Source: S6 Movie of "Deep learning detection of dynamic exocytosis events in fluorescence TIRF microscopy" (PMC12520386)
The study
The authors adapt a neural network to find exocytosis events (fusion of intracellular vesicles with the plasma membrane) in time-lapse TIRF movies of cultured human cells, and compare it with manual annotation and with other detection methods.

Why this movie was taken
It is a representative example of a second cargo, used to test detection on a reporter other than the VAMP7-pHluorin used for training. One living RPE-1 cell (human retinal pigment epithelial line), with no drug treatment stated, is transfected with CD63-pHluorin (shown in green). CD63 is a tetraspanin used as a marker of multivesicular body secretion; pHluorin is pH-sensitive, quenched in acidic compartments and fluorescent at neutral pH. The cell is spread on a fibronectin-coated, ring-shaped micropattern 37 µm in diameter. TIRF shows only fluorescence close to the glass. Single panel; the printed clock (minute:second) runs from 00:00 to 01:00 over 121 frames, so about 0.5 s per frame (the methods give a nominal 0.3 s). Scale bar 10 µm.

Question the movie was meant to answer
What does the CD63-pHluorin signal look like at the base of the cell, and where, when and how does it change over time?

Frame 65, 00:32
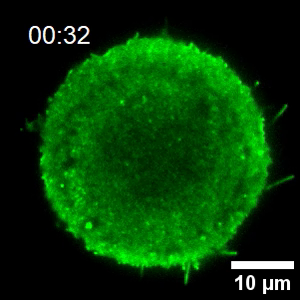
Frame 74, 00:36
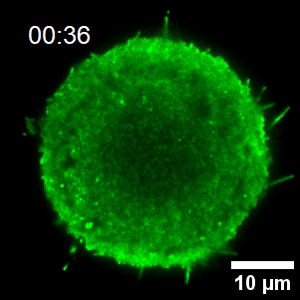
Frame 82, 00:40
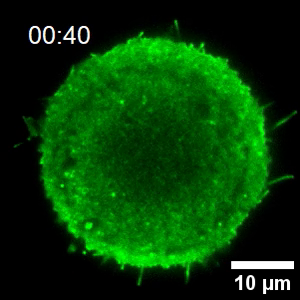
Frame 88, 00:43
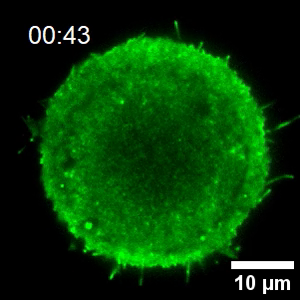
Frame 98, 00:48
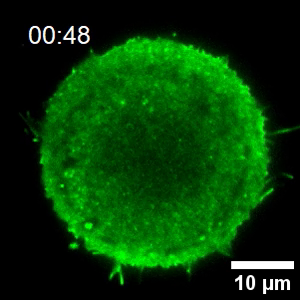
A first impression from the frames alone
A CD63 punctum waits compact for about 4 s and then opens. Seen: the punctum stays compact and in place from about 00:37 to 00:40, then at 00:41 becomes a wider, brighter patch that spreads and fades. Most resolved events show little or no such wait. Its total signal rises several-fold at opening (measured for the notes). Inference: a partly acidic vesicle may have docked before fusing, a narrow pore may have dilated late, or a pre-existing cluster may have coincided with a separate fusion. Another fusion had opened about 3.5 µm away along the same border just before.

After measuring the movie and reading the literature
A vesicle spot lingers 4 s before spreading
In one cell carrying a glowing vesicle marker, one spot switched on, stayed small and still for about 4 seconds, and then suddenly spread into the cell surface and vanished, as if a vesicle had paused before releasing its cargo; whether its pore was already open during the pause was not tested.

When a vesicle carrying a pH-sensitive reporter fuses, it lights up as its lumen meets neutral medium, and its membrane proteins then spread. The test that would say whether the pore was open during a pause, an acid pulse or a second tag, cannot be run on this movie. What follows establishes the pause, in one event in one CD63 cell, and not its cause.

At the lower-left border of the dim centre nothing stable is present until frame 73. A punctum rises over frames 74-75 and stays compact with near-constant signal through frame 81, about 3.5-4 s. It then widens from sigma 1.3 to 1.6, 2.65 and 3.35 pixels, its apparent signal reaching 3.7 times the plateau before fading. Drift, repeated frames and clipping do not explain it. The opening is displaced about 0.1 µm from the waiting spot, more than the fit error, but other candidates show as much. Chance overlap is about 0.2% per burst, or 15% somewhere among 97 candidates on position alone; the shared appearance and disappearance make two objects unlikely (inference).

It is the longest wait of 97 automatic candidates, 79 of which show none; that list includes false hits. Elsewhere the sequence was confirmed in 1 of 3 movies: two VAMP7 events in S3, waiting 8 and 3 frames, none in S1 or S5.

Two readings of the pause remain close. I lean to delayed dilation of an open, narrow pore (about 50%), because one of the two S3 events is brightest when it first appears and spreads only later. A sealed, partly neutral vesicle that docked and then fused is nearly as likely (43%): the target has no onset flash, its plateau creeps upward and is a quarter of the peak, the other S3 event does not clearly settle, and the S3 dimming could itself be pore reclosure. The jump at opening is 1.9-3.7 fold over the plateau in all four examined events, but 1.2 fold over the onset peak in S3 frame 81, so it does not choose between them. The bafilomycin half was too crowded to help.

Fig 4, S4 Fig and the passages read report detection scores and decay, not a wait; S4 Table was not opened. The nearest paper opened, PMC7427632, describes plateaus before full fusion for VAMP2 in developing neurons; docking waits of 2-30 s are known in INS-1 cells (PMC7930027). What is left as new is one CD63 example in an RPE-1 cell.

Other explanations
1. A sealed, only partly acidic vesicle docks and fuses at frame 82. About 43%. FOR: no onset flash, low plateau, 3.7x rise, fading in over two frames. AGAINST: nothing measured excludes it; the flash in S3 frame 81 shows only that the other route may exist.
2. A separate cluster plus an unrelated fusion at the same place. About 3%. FOR: measurable 0.1 µm offset. AGAINST: punctum absent before frame 73-74 and gone with the patch. Nineteen comparable puncta in 36,593 px give about 0.2% chance overlap within 1 px per burst; over 97 candidates that is about 15% for at least one overlap somewhere, so position alone is not decisive. The joint appearance and disappearance lowers it strongly (inference, not computed).
3. A partial release followed by a second fusion of the same or a neighbouring vesicle. About 3%. The faint patch at frame 91 would fit reopening but is one frame.
4. Artefact. About 1%; checks in checks are negative.

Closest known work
NEAREST, opened: PMC7427632, a review describing VAMP2-pHluorin events in developing neurons with a plateau after pore opening, then full fusion (FVFd) or kiss-and-run (KNRd). Same: plateau, then loss of signal. Differs: neuronal VAMP2. LEFT AS NEW: only one example with CD63 in an RPE-1 cell, with the pore state unproven.
PMC4217495 (opened): persistent receptor exocytosis in neurons, cargo clustered at the insertion site for a variable time, pore closing and reopening. Neurons and other cargo.
PMC7930027 (opened): VAMP2-pHmScarlet in INS-1 cells, docking dwell 2-30 s before the fusion burst; it says SEP is too dim to show docking. Supports rival 1 as a kind, and its SEP remark counts against seeing a fully acidic docked vesicle here.
PMC5525284 (opened): TIRF model with a release rate before lateral diffusion for TfR-pHluorin and Langerin; continuous release rather than a flat wait.
PMC8440521 (opened): exocyst tethering and full fusion against kiss-and-run, TfR-pHluorin.
PMC5839777 (opened): CD63-pHluorin in HeLa, mean signal duration about 107 s; persistence, not wait-then-spread.
PMC6080937 (opened): CD63-pHluorin MVBs remaining fused over 10 min.
PMC8631473 (search result only): polarised TIRF of fusion pores.

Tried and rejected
Drift, repeated frames and clipping: not found at the target. The first reader's refuting test, an offset, came out measurable (about 0.1 µm) but no larger than in other events. The second, recovery of the punctum, was not seen, apart from one faint wide patch at frame 91. Compact-spot tracking gave many long-lived, mostly dim puncta and its output was cut off, so it gives no count of waits without opening. Two of three static controls gave broad fits and were not used. Automatic long dwells in S1 at frames 93 and 112 were drawn squares; the S1 frame-51 burst lies beside a spot that persists. Main frames 29 and 114 have offsets above 3 px; main frame 80 (119,262) is the cell edge. S3 frame 38 and the bafilomycin hits were crowded. Ten searches found no report of this for CD63, which is limited evidence of absence.

